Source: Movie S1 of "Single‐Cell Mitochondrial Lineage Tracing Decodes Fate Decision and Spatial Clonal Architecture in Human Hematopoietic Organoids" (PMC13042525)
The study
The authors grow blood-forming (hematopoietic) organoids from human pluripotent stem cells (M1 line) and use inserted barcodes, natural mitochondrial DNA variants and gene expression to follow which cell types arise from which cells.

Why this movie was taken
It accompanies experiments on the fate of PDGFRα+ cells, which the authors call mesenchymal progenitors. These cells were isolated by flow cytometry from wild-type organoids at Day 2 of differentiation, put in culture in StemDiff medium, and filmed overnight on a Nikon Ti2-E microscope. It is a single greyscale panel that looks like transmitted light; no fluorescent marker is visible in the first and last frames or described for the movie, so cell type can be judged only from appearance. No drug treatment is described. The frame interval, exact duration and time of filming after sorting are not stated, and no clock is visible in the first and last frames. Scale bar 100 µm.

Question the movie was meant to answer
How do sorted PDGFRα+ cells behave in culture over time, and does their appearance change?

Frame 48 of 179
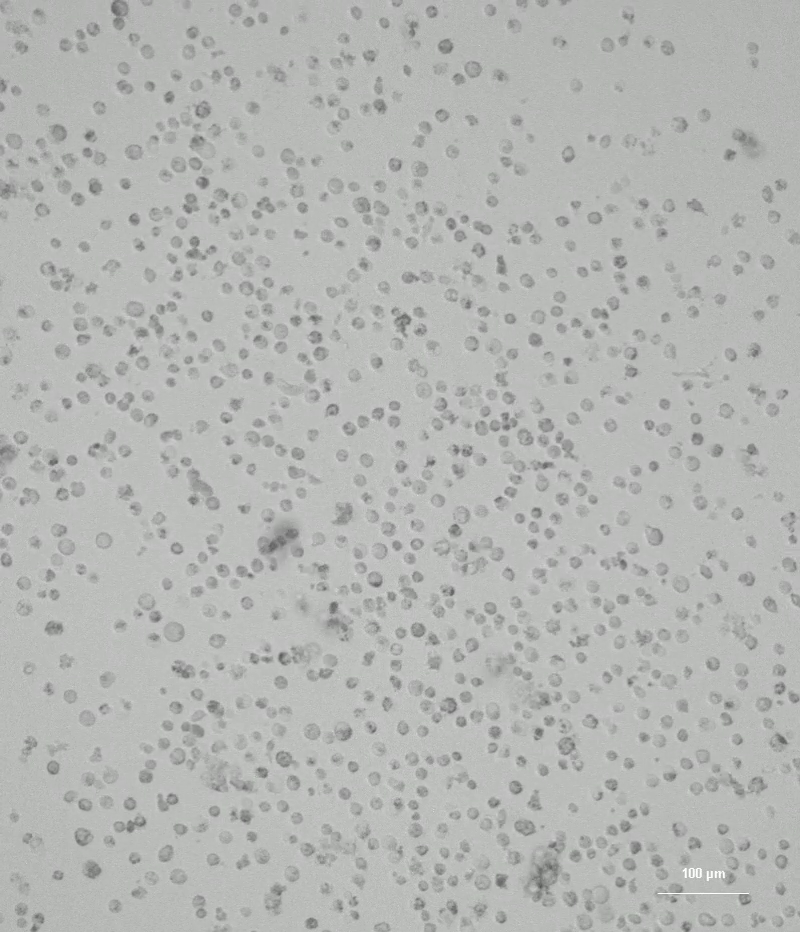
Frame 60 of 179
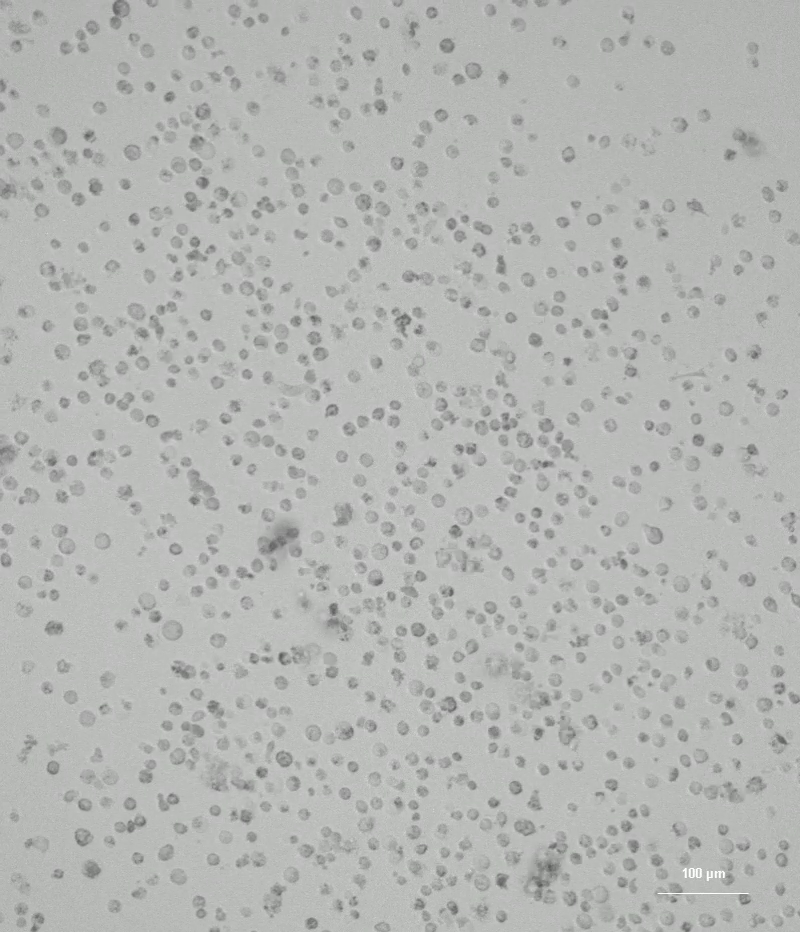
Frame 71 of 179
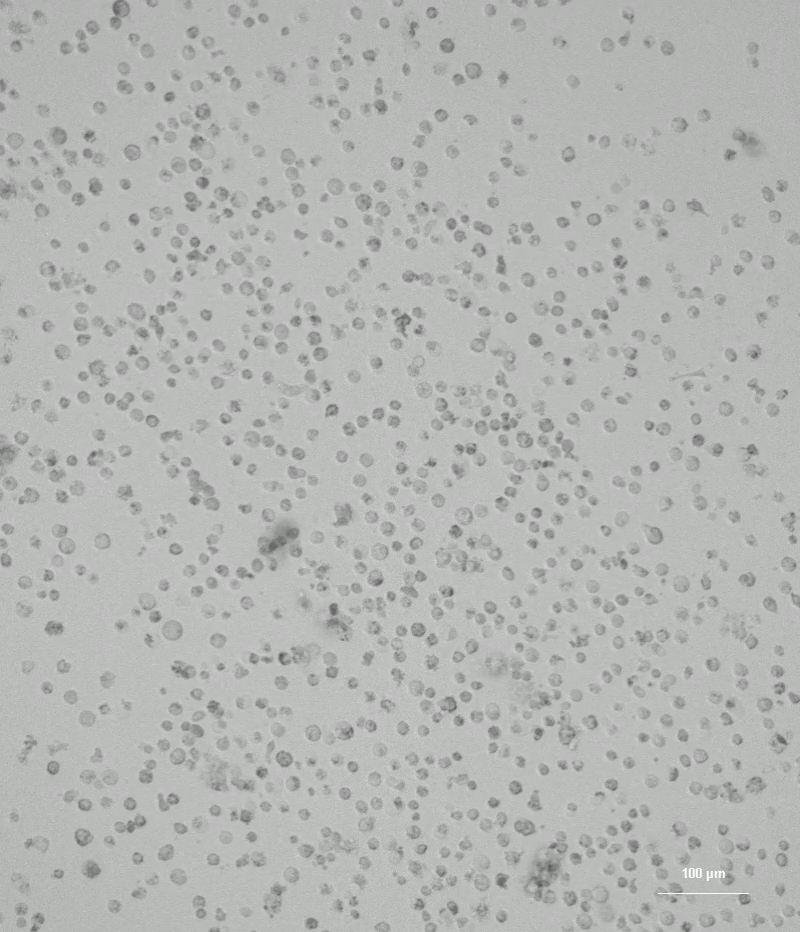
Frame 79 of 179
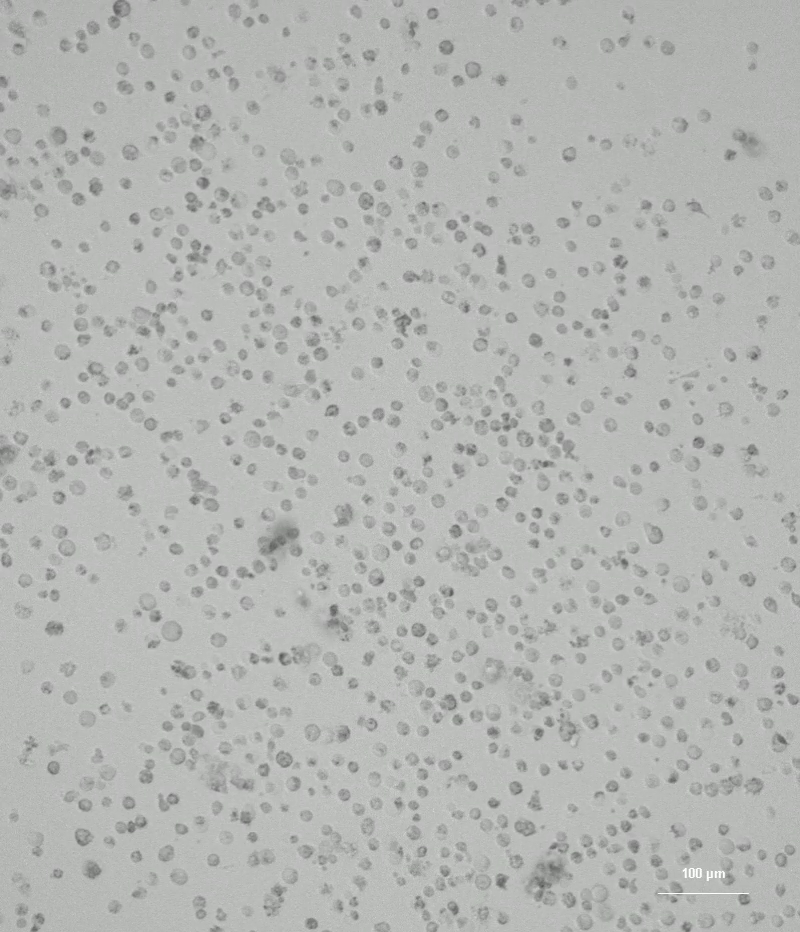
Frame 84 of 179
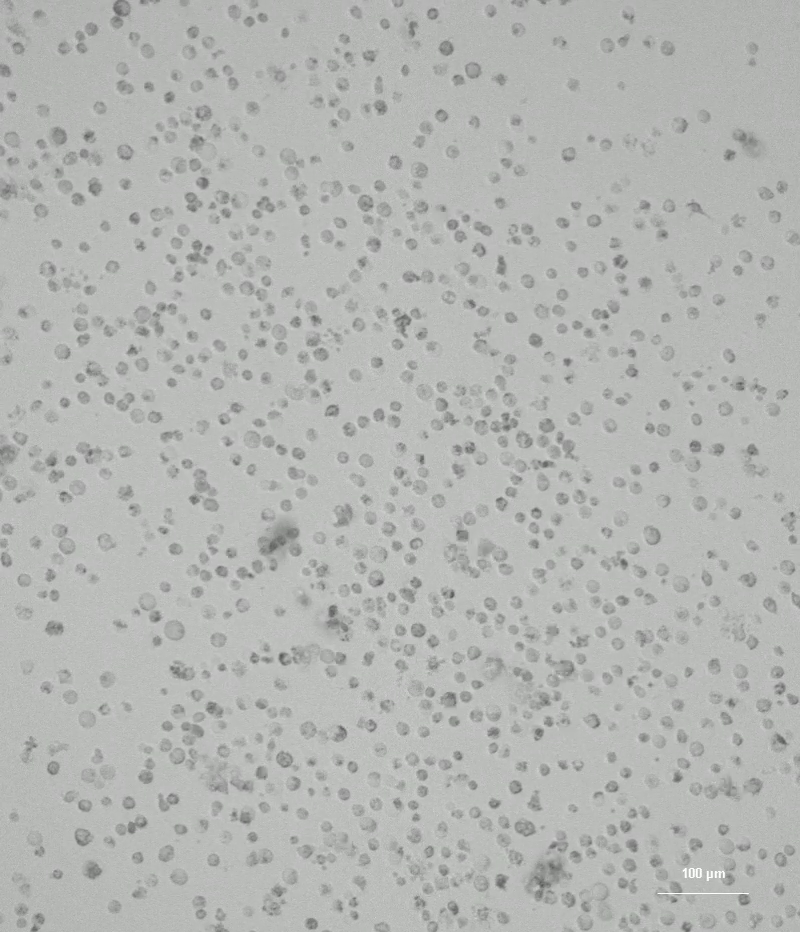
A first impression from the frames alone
A lone cell grows a tail in steps, then shifts its body while the tail tip stays nearly fixed. Seen: the tail lengthens by a few micrometres at updates from 48 to 84 while the body stays in place. At the update near 96 the body moves about 14 µm, the first tail's tip stays within about 5 µm, and a second process appears on the side it moved toward. The outer part of that second thread later thins to a detached bead (168). Established: a fixed tip with a moving body is what integrin anchorage and traction would give. Inference: this may be a rare adhesion-competent mesenchymal cell that moves by process extension and body translocation without a broad lamellipodium, among hundreds of cells that stay round. A passive tether pulled by a drifting body is the alternative.

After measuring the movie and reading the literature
Lone cell grows a tail, then shifts sideways
One cell among about 800 mostly round ones slowly grew a thin tail while its body stayed still and then, between two images, shifted about 15 micrometres in a way that looks more like the whole cell turning about its tail end than clear crawling, but the cause cannot be settled from this movie.

This is 1 cell, 1 shift, 1 movie. The tests that would settle its cause (minute-scale images, actin and adhesion markers, death and fate stains, a repeat) cannot be run here.

Among roughly 800 mostly round cells, one near (694,205) is angular and puts out a thin tail. The movie has only 15 real images, each held for 12 frames while compression sharpens it, so behaviour is known in coarse steps of unstated length.

The tail growth is real. From frame 36 to 84, 5 images, the tip moves from 14 to 23 px (about 16 to 26 µm) from the body centre, while the body moves less than 2 px. A tether drawn out by a drifting body would need body motion, so outgrowth from an attaching cell is the better reading.

The shift is also real. At 84>96 the body moves 13.9 px (about 15 µm), whereas cells within 120 px move a median of 0.5 px. It is the same cell: its patch correlates at 0.95, above all 281 others.

Its meaning is less clear than the first reader proposed. If the body pulled itself from an anchored tail toward a new leading process, the tail should change length and the new tip should hold. Instead tail length stays at 23-24 px, and the side spur, present before the shift, ends about 17 px further on. All three landmarks fit one 24 degree rotation within 2 px, against up to 7.6 px for translation. A swing about the tail region is thus favoured, but modestly: independently regrown processes would fit as well in about 4% of simulations, the fit worsens to 2-4 px with neighbouring image pairs, and the pivot point is poorly fixed. Nor is there a current to push it: only 10 of 17 moving cells went the same way at that update. Two round cells did jump singly one update earlier. Active crawling stays possible.

Two details need correcting. The second process did not first appear with the shift. The clear detached bead lies on the original right-hand tail, from frame 132; a fainter spot lies below the second process. The tail's visible end moves after the body stops, so it is not firmly pinned.

The paper does not describe this cell; it cites the movie as showing differentiation into fibroblasts and endothelial cells, which unlabelled images cannot establish. Tails and processes in spreading mesenchymal cells are well documented (PMC7463699). This is a sound observation of ordinary biology, not evidence for a new mode of movement.

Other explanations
1. Active process-led translocation (the reader's view), 0.3 for the shift. For: spur present before the shift on the side moved toward; tapered angular shape; neighbours still; no common flow at that update. Against: spur tip moved 16.6 px with the body rather than holding (a regrown tip between images could hide this); tail length unchanged; motion off the tail axis; 0 further body shifts in the next 6 images.
2. Body drift pulling a passive tether: unlikely for frames 36-84 (tail grew without body motion); possible for the shift. Two tail-less round cells made single jumps while their neighbours stayed still, both in +y and both at 72>84, so individual cells can be displaced; but that is 2 cells picked by eye one update earlier, and the field shows no directional bias at 84>96.
3. Dying cell with beaded protrusions, about 0.2. For: detached bead; a nearby stretched cell around (690,375) breaks into pieces; beads-on-a-string protrusions of dying cells are published (PMC4490561, abstract). Against: the body does not fragment or lose much area (192 px2 at frame 84, 182 at 168). No death marker, so not excluded.
4. Stage drift or wrong-cell linking: rejected.
5. Codec artefact: frames within each hold are compression refinement, but the new shape persists across 7 real images, so rejected.

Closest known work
Nearest opened: PMC7463699 (passages): label-free imaging of Rat2 fibroblasts spreading and polarising, with tail-like rear, failed tail retraction and elongated bipolar cells. Same: spontaneous tail and process formation in a spreading mesenchymal cell. Differs: fibronectin, minutes-scale sampling, perturbations, no hPSC progenitor. Left as new: only that one cell in a sorted hPSC PDGFRA+ culture does something similar.
PMC11790904 (opened, passages): neurons extend a leading process, then translocate the soma. Same order of events; differs in cell type, 2-min frames and tested mechanism.
PMC6428685 (opened, passages): hPSC PDGFRA+ mesoderm to mesenchymoangioblasts, pericytes and smooth muscle; its time-lapse concerns contraction and tube support. Same cell family only.
PMC4490561 (abstract only): dying monocytes form beads-on-a-string protrusions. Same: beaded thread. Differs: cell type; the body here stays whole.
PMC6863396 (abstract only): rear retraction and membrane tension.

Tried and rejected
Automatic search for other cells with processes: not specific, it picked up debris and touching pairs, so 'rare' is by eye only. Nearest-neighbour jump search gave 140 candidates, mostly mislinks; the top 20 were viewed as pairs and 4 sites over time, and two round-cell jumps were accepted. Automatic tip trace fails from frame 120 because the tail has a gap, so the distal spot was measured directly. A shared drift of loose cells in the direction of the shift was tested and not found at 84>96. Stage drift and wrong-cell linking rejected.

